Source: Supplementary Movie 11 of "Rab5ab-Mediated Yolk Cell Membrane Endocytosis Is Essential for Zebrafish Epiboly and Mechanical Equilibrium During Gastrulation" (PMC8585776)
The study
The authors inject morpholinos into the yolk syncytium at the 512-1024-cell stage, to lower rab5ab (a GTPase of endocytosis) only in the yolk cell ("YMO"), and examine epiboly, the spreading of the blastoderm over the yolk, and its mechanics.

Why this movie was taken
To compare mechanics in a control YMO (left) and a rab5ab YMO (right; medium dose, 4 ng, according to the matching figure). Grey is two-photon fluorescence of membrane-GFP embryos, in meridional section about 350 µm deep; half of each section is shown. Coloured contours are mechanical power density, not a stain: it is calculated by hydrodynamic regression from velocity fields of yolk granule movements. Blue is negative (elastic resistance to deformation), green zero, red positive. Colour scale is equal for each time point. The magenta outline with green dots is not explained; the poles are not labelled. Printed clock 00:00 to 10:00, in hours according to the caption; 121 frames, so about 5 min per frame if evenly spaced. Scale bar 100 µm.

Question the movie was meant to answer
How do the distribution, strength and timing of mechanical power density compare between control and rab5ab YMO embryos?

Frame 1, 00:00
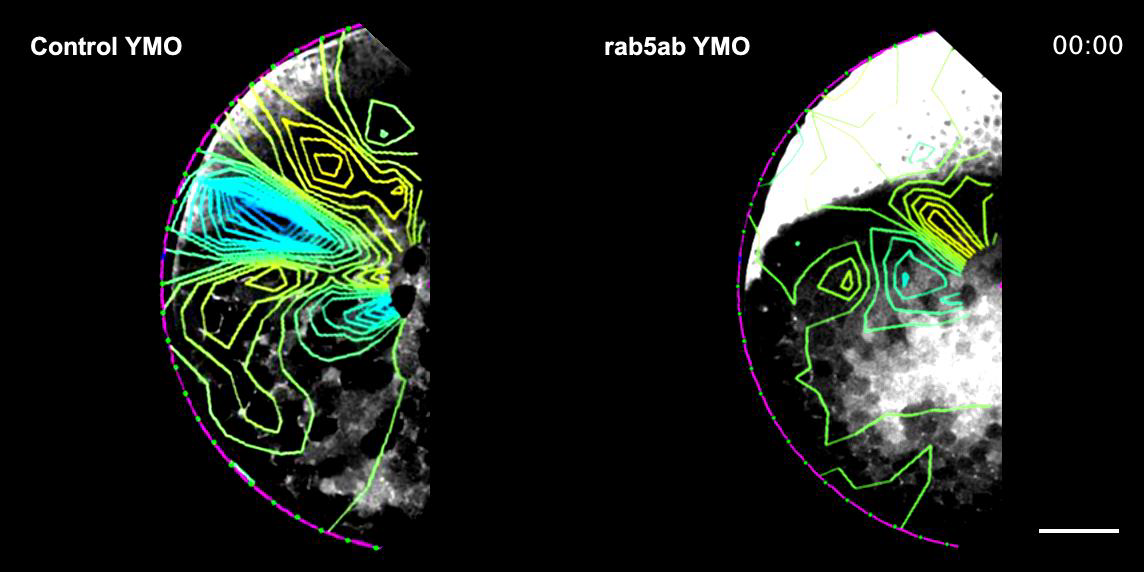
The zebrafish blastoderm, a cap of deep cells under an epithelial enveloping layer (EVL), sits on one large yolk cell and must spread over it. The yolk's syncytial layer lies beneath the cap and just ahead of its margin. In other work, the EVL edge is attached to this layer, whose contractile actomyosin pulls the margin vegetally, while macropinocytosis there removes yolk membrane ahead of it (PMC12912265). Surface traction also drags the viscous yolk, so granule movements can be used to infer where mechanical power is generated or resisted. Lowering Rab5ab only in the yolk tests whether its endocytosis shapes those mechanics.

Both embryos start with their margins near the equator. In the rab5ab morphant, a thick cap tapers to that margin and the yolk bulges up beneath it. The control's cap is already much thinner and fades out close to the equator, so margin position is roughly matched but cap thinning is not; the morphant may already lag.

The control shows a strong wedge of negative power, read as elastic resistance, running inward from the surface near the equator, with positive zones on either side and a second negative focus deep in the yolk. The morphant shows only weak, mostly deep foci. One time point cannot tell whether Rab5ab loss weakens this pattern, delays it, or reflects fluctuation.

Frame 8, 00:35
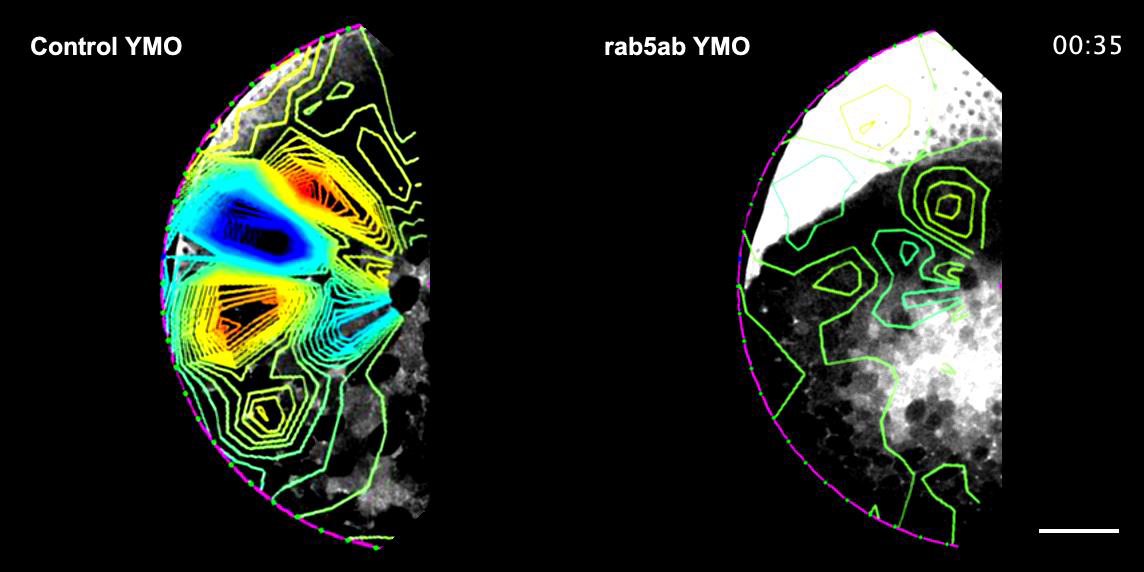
The control embryo is working increasingly hard against its own stiffness near the equator. The negative wedge, read as elastic resistance, deepens mostly over the first 20 minutes and then holds its place and strength. The positive zone on its animal side strengthens until about 00:25 and then stretches out and eases slightly, while the one on its vegetal side is still growing. This persistence makes a momentary fluctuation an unlikely explanation for the control pattern. Power depends on both stress and deformation rate, so greater traction at the yolk surface, probably actomyosin-driven, or simply faster yolk flow could produce the rise.

The rab5ab morphant shows no comparable build-up. Its deep positive focus beneath the cap rounds up and its negative neighbour weakens, while the blastoderm margin stays near the equator. Reduced yolk endocytosis could be limiting surface traction, but a delay or stage mismatch remains possible.

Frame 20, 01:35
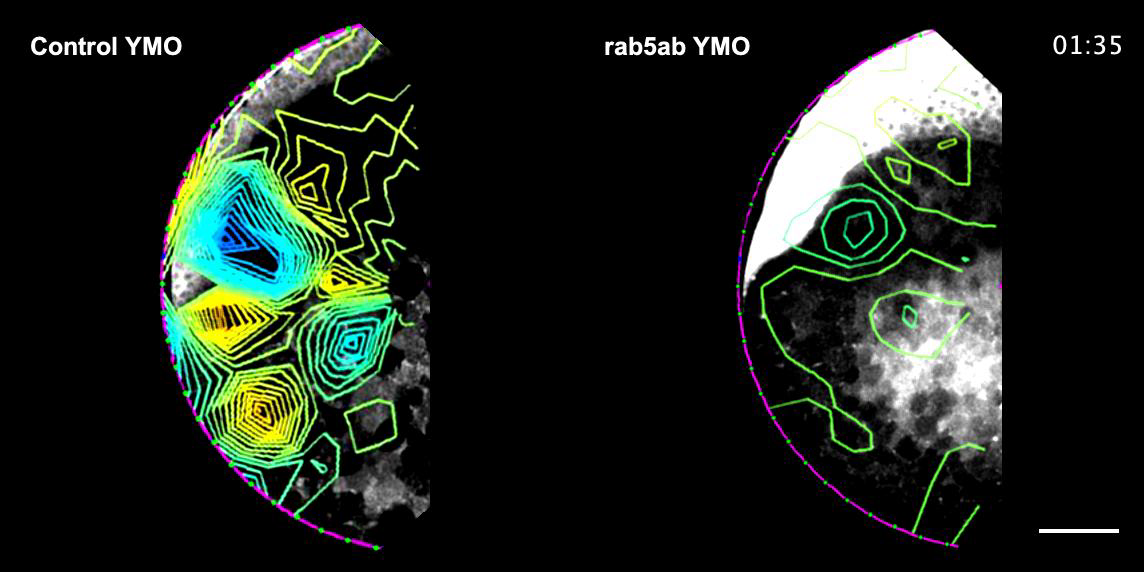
The control yolk is easing from its peak of resistance while new mechanical zones form along its surface. The positive zone on the animal side weakens first, within about 10 minutes, then fluctuates. The negative wedge near the equator stays strong until about 01:05, then loses intensity, most clearly by 01:35, without leaving its place. The equatorial positive zone narrows, while a second, more vegetal positive focus strengthens and the deep negative focus rounds up. From about 00:50, thin zones also appear at the surface itself, positive over the cap beside the wedge and negative just past the equator. Thick blastoderm shows up to the animal edge of that negative zone, so the advancing margin or the yolk cortex next to it is probably being deformed there. Yolk flow is probably reorganising; relaxed surface tension could also explain the wedge's decline.

The rab5ab morphant now develops a negative focus of its own, just under the blastoderm near its margin, from about 01:05, but it is far weaker than the control's. Its yolk also domes further into the thinning cap while the margin stays near the equator, so tissue rearrangement continues. This keeps delay a possibility, alongside a lasting loss of strength through impaired yolk endocytosis.

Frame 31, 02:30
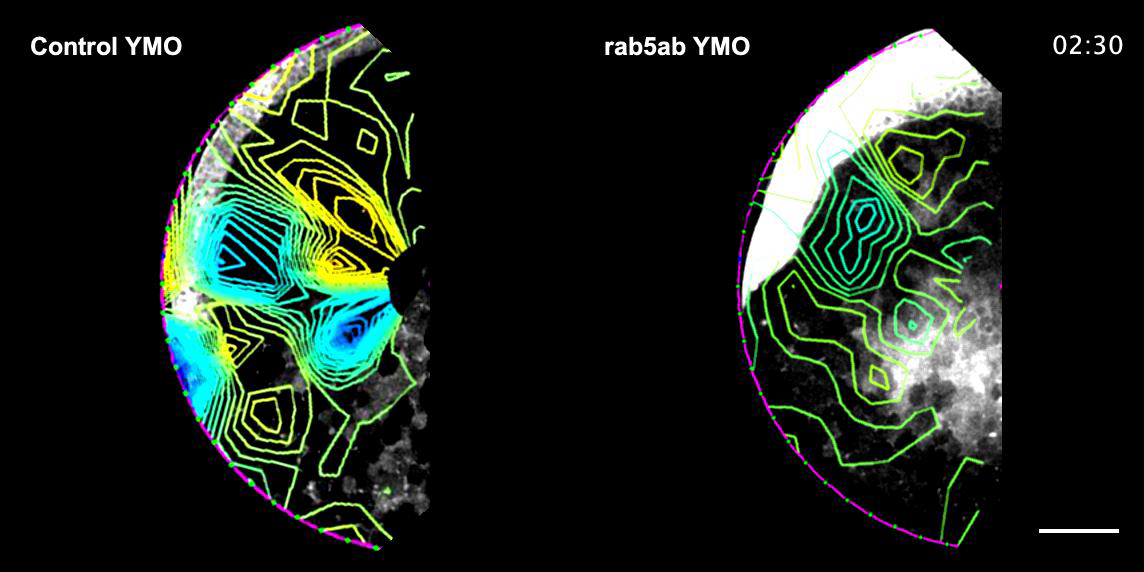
The control yolk is redistributing its resistance rather than simply losing it. The equatorial wedge keeps easing, with a brief rebound near 02:05, while negative power builds steadily in the surface zone just past the equator, and the deep focus intensifies sharply from about 02:15 beside a strengthening positive zone. The equatorial positive zone flares briefly and then collapses after 02:05, and the vegetal positive focus fades. Thick blastoderm borders the surface zone on its animal side and bare yolk lies beyond it, so the zone probably spans the hidden margin, where marginal tissue and contractile syncytial layer could both be stretched or compressed. The deep pair probably marks reorganised internal flow.

The rab5ab morphant's resistance under the cap enlarges and strengthens until about 02:10–02:20, a small positive focus forms beside its margin, and a second deep negative focus grows, but all stay much weaker than the control's. Its central cap thins as the yolk keeps doming, yet the margin advances only some 20 µm. The pattern is therefore not abolished: it appears later and weaker, consistent with delay, reduced traction, or both.

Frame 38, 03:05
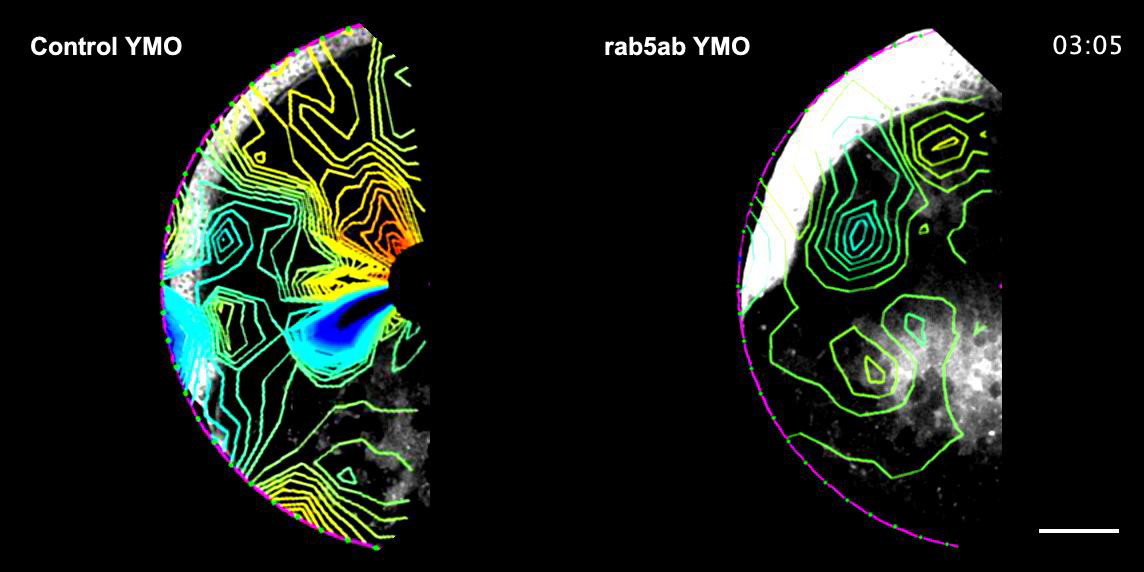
The control embryo is moving its mechanical work deep into the yolk while its blastoderm extends well past the equator. The animal-side positive zone strengthens from 02:35, peaks around 02:50 and then stays high. The deep negative focus beside it reaches its strongest level by about 02:55–03:00, as the equatorial wedge fades to a small remnant. This pairing probably marks fast internal yolk circulation with steep velocity gradients, though values bordering the blank central region may be exaggerated. A new positive band also grows near the vegetal pole from 02:50, so driving power now appears there.

Surface resistance persists, a little weaker than at 02:30. By 03:05 thick tissue shows at its vegetal end, roughly 150 µm past the equator, with a thin film, probably EVL or syncytial layer, running ahead. This zone therefore covers the marginal blastoderm rather than only yolk beyond it.

The rab5ab morphant shows no matching surge. Its resistance under the cap strengthens slightly to about 02:40–02:50 and then eases, its second deep focus fades, and its positive neighbour only fluctuates. The cap's inner face smooths as the margin gains under 10 µm, so a lasting deficit in surface traction looks somewhat likelier, but delay isn't excluded.

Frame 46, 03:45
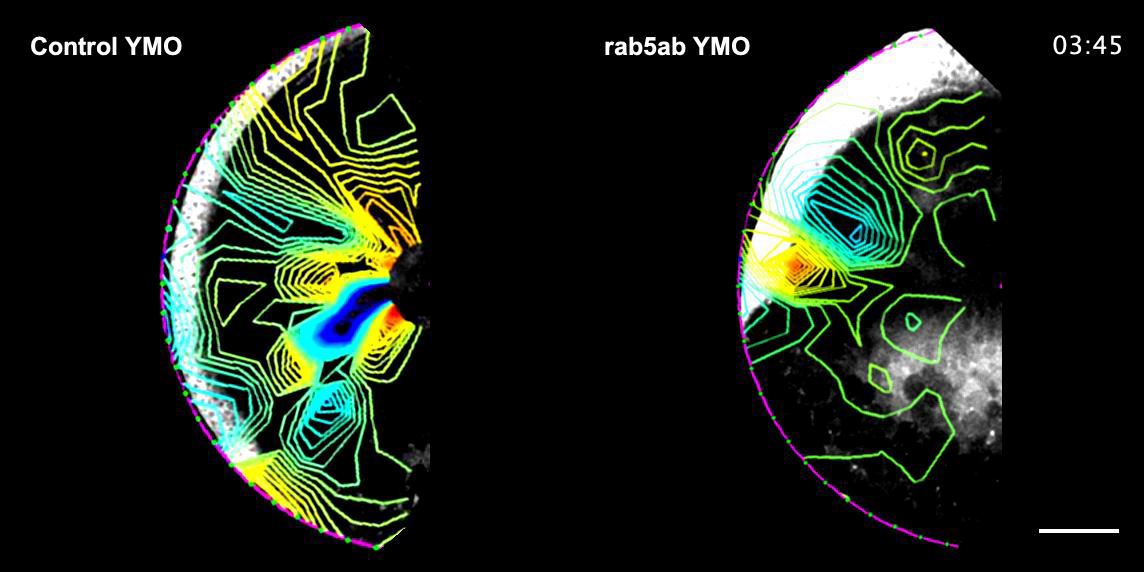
The rab5ab morphant is now building a paired pattern of power at its marginal blastoderm, hours after the control showed strong equatorial activity. Resistance under its cap, read from negative power, strengthens and spreads toward the margin. Beside it a positive focus appears around 03:20 on the inner face of the marginal tissue, then intensifies sharply by 03:40, with weak resistance just ahead of the margin. The pair now equals or exceeds the control's surface zones in strength, though not its deep foci, yet the margin gains barely 15 µm. Yolk-surface traction may be engaging here at last, probably actomyosin-driven, with nearby yolk resisting deformation. This favours delay more than my last note did, although the pair doesn't reproduce the control's pattern exactly.

The control blastoderm advances roughly 90 µm, well past the equator. Its surface resistance keeps easing, while positive power persists vegetally and by 03:45 sits just ahead of the margin, where the yolk cortex could be driving the advance. Its deep resistance stays strong, and a second negative focus emerges vegetally by 03:40, suggesting that internal yolk flow is shifting with the margin.

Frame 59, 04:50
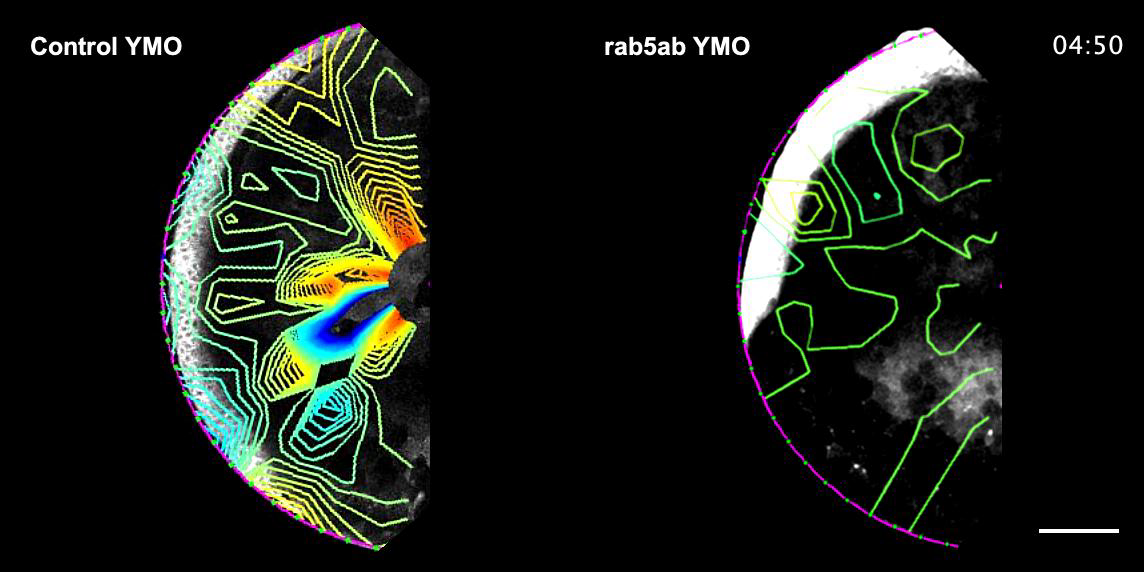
The rab5ab morphant cannot sustain the burst of mechanical work at its blastoderm margin. The paired pattern holds until about 04:05, then the positive focus drops sharply by 04:20 and is almost gone by 04:30, while the resistance under the cap fades over the same period. Only a weak positive focus returns, further toward the animal pole. Yolk flow or cortical traction has probably slackened, and both would lower power. Meanwhile the cap evens out in thickness and its margin creeps only some 20 µm vegetally, so cells keep rearranging with little epibolic gain. Such a brief burst weakens the simple delay I favoured at 03:45 and fits poorly sustained traction better, although a later recovery remains possible.

The control shows its deep positive–negative pattern essentially unchanged from 03:55, but even its tissue texture is identical, so this is probably a held last image rather than a mechanical steady state; it can't be used for timing from here.

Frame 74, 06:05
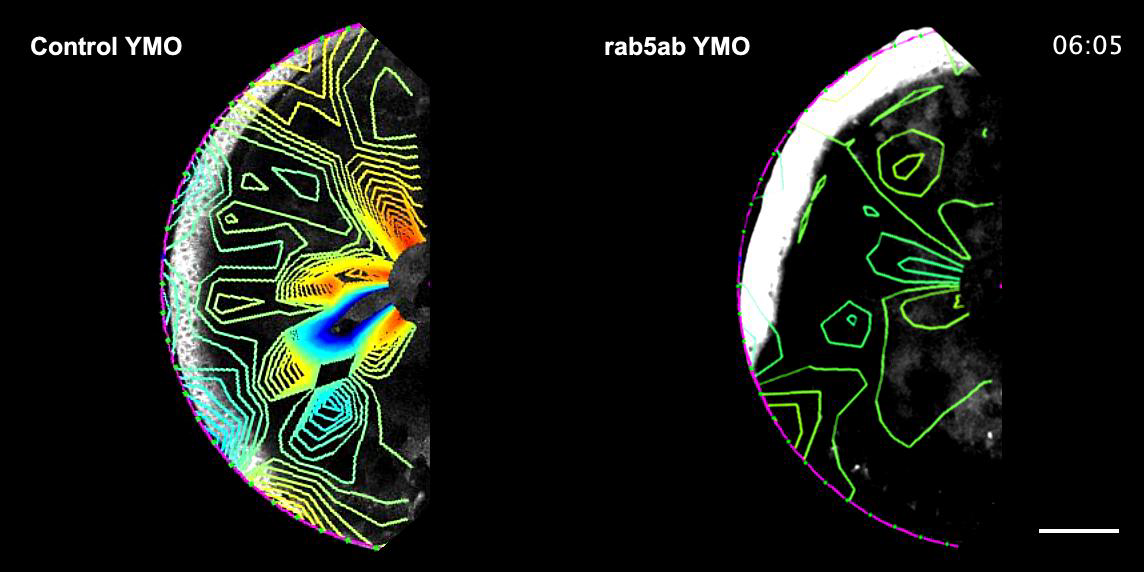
The rab5ab morphant recovers some mechanical activity, but weakly. The positive focus at the blastoderm's inner face strengthens until about 05:15. A zone of resistance on its vegetal side peaks around 05:15–05:30, and both are almost gone by 06:05. Activity then shifts. A faint negative-positive pair forms deep in the yolk from about 05:40, and a weak positive zone grows just ahead of the margin. This roughly echoes the control's earlier move from the equator to deep yolk and margin, so yolk flow is probably reorganising along a similar sequence, later and with far less power.

The morphant's margin advances about 30 µm vegetally in 75 minutes, only slightly faster than over the previous hour, as its cap thins. My last note leaned too far from delay: delay and weak traction together now fit better. Residual Rab5ab could allow this slow progress, though cell rearrangement within the cap may contribute.

The control remains a held image.

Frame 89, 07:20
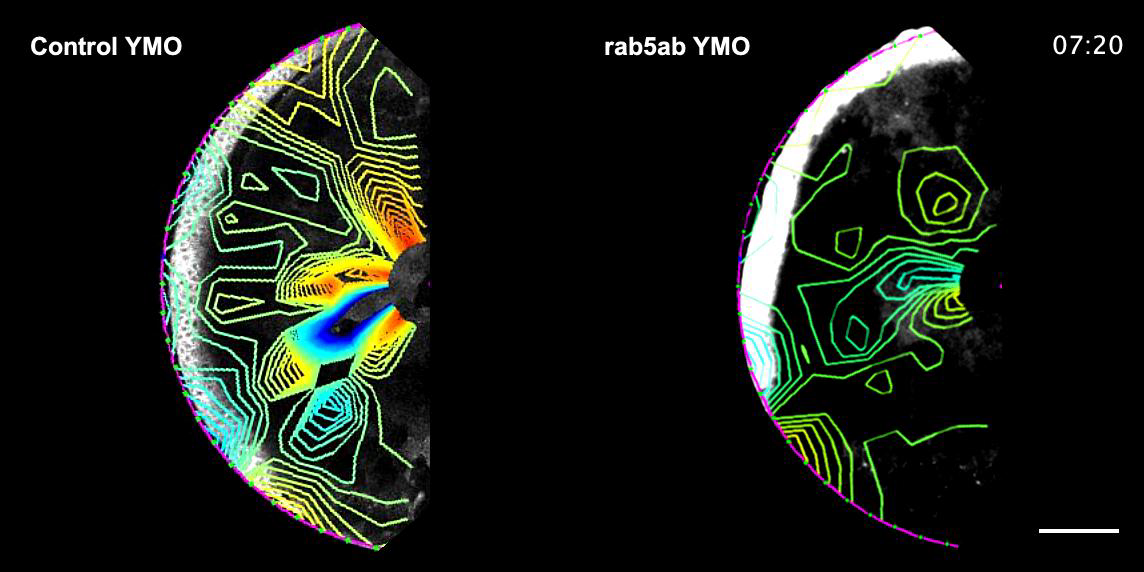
The rab5ab morphant is now sustaining mechanical work at its blastoderm margin and deep in its yolk. Resistance at the margin strengthens steadily from about 06:20, matched by a growing positive zone on the bare yolk surface just ahead. Deep in the yolk, the faint negative-positive pair intensifies until about 06:55–07:10, with a positive focus on its animal side, then eases slightly. This activity has now lasted over an hour.

The surface layout resembles the control's at 03:45, resistance over the marginal tissue and driving power ahead, over three hours later and weaker. The deep pair does not: here resistance lies animal to the positive focus beside the central region, whereas the control had strong positive power animal to its resistance. That supports delay at the surface, with internal flow still organised differently. Probably the yolk cortex ahead of the margin is now pulling, and yolk dragged along the surface is returning through the interior. The cap thins, most clearly toward the animal pole, while its margin gains about 50 µm against about 30 µm in the previous 75 minutes, so renewed power accompanies a modest speed-up.

The control remains a held image.

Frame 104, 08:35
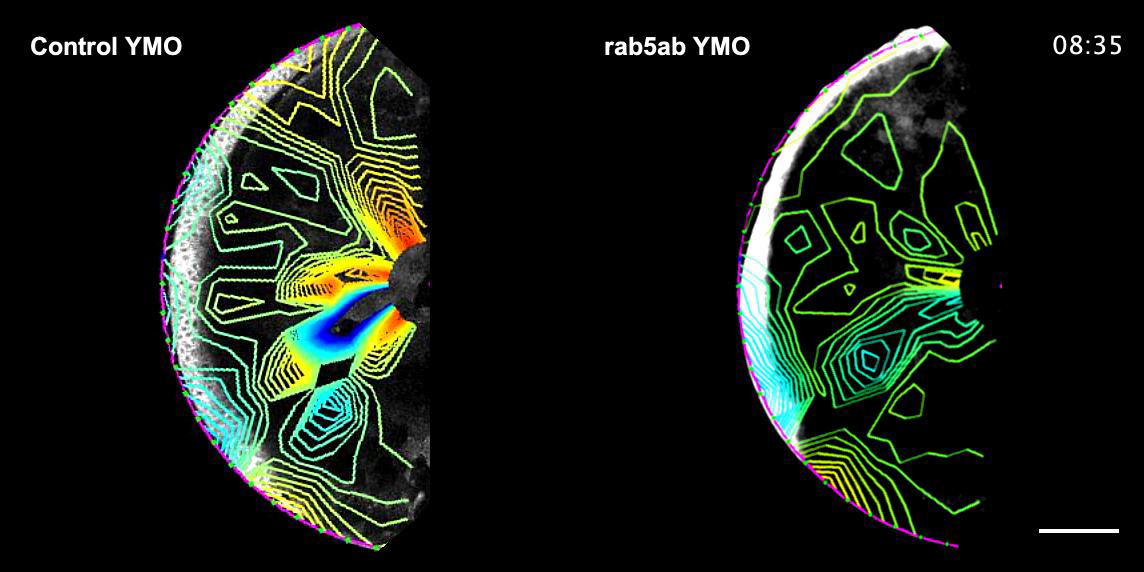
The rab5ab morphant's epiboly keeps speeding up along with its yolk mechanics. Its margin gains about 80 µm along the yolk surface, against about 50 and 30 µm in the two previous 75-minute intervals, while most of the cap thins by roughly 40%. Resistance strengthens under the margin and spreads back along the covered surface, mostly by 08:10. The positive zone ahead moves vegetally with the margin; it eases around 08:10–08:20 and recovers by 08:35. This probably reflects yolk cortex pulling ahead while the spreading cap and underlying surface resist deformation, though cap thinning could itself help push the margin.

Inside the yolk, the resistance focus intensifies until about 08:00 and shifts vegetally. Near the centre, the pair reverses order by about 08:10, with positive power now animal to negative, as in the control. Return flow is probably relocating as the margin descends. This control-like layout, still weaker inside the yolk, strengthens the case for delay plus reduced force, and coupling of power to epiboly looks likelier than at 07:20.

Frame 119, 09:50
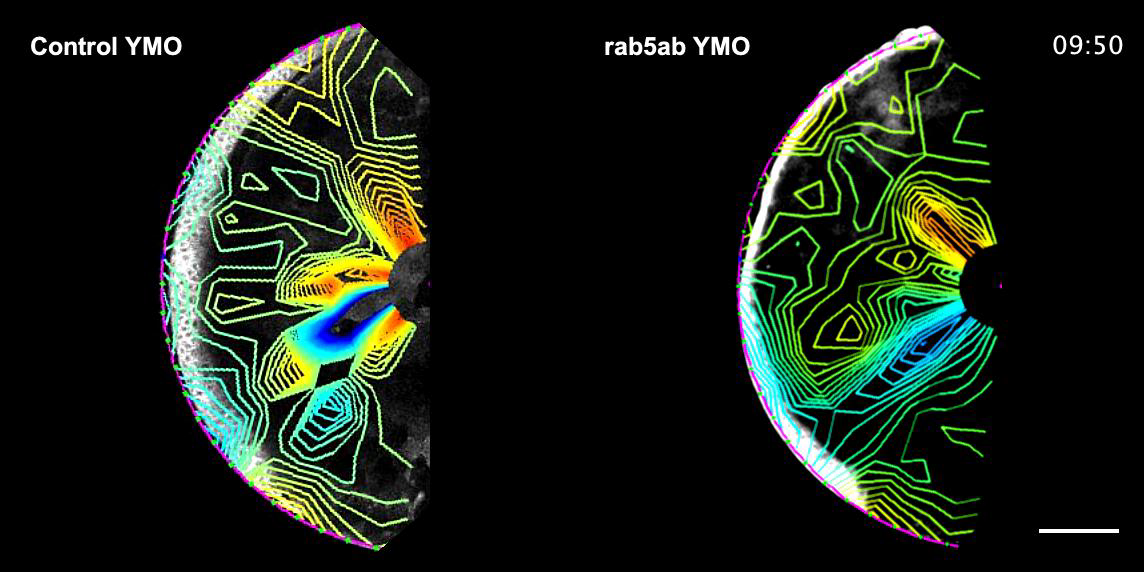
The rab5ab morphant is epibolising faster still as its yolk works harder. Its margin gains about 110 µm, up from 80 µm, and by about 09:10 reaches the control's last recorded position, some five hours later. The positive zone ahead keeps pace, strongest around 09:25, and shrinks as tissue covers it. Tissue thickens just behind the margin while the flank thins, so deep cells are probably accumulating there.

Inside the yolk, a positive focus emerges on the animal side of the central region from 08:50, strengthens sharply from 09:05 and stays high to the end. The neighbouring resistance strengthens and moves inward, linking with surface resistance that now lags behind the margin. This probably reflects faster return flow, though values beside the blank centre may be exaggerated.

At matched margin position, surface power looks close to the control's, but deep power is clearly weaker. By 09:25–09:50 the deep positive focus approaches the control's recorded level, while deep resistance is still weaker and less extensive. The delay is clear, whereas the internal deficit is narrowing and may be partly delay too, perhaps with slower flow.

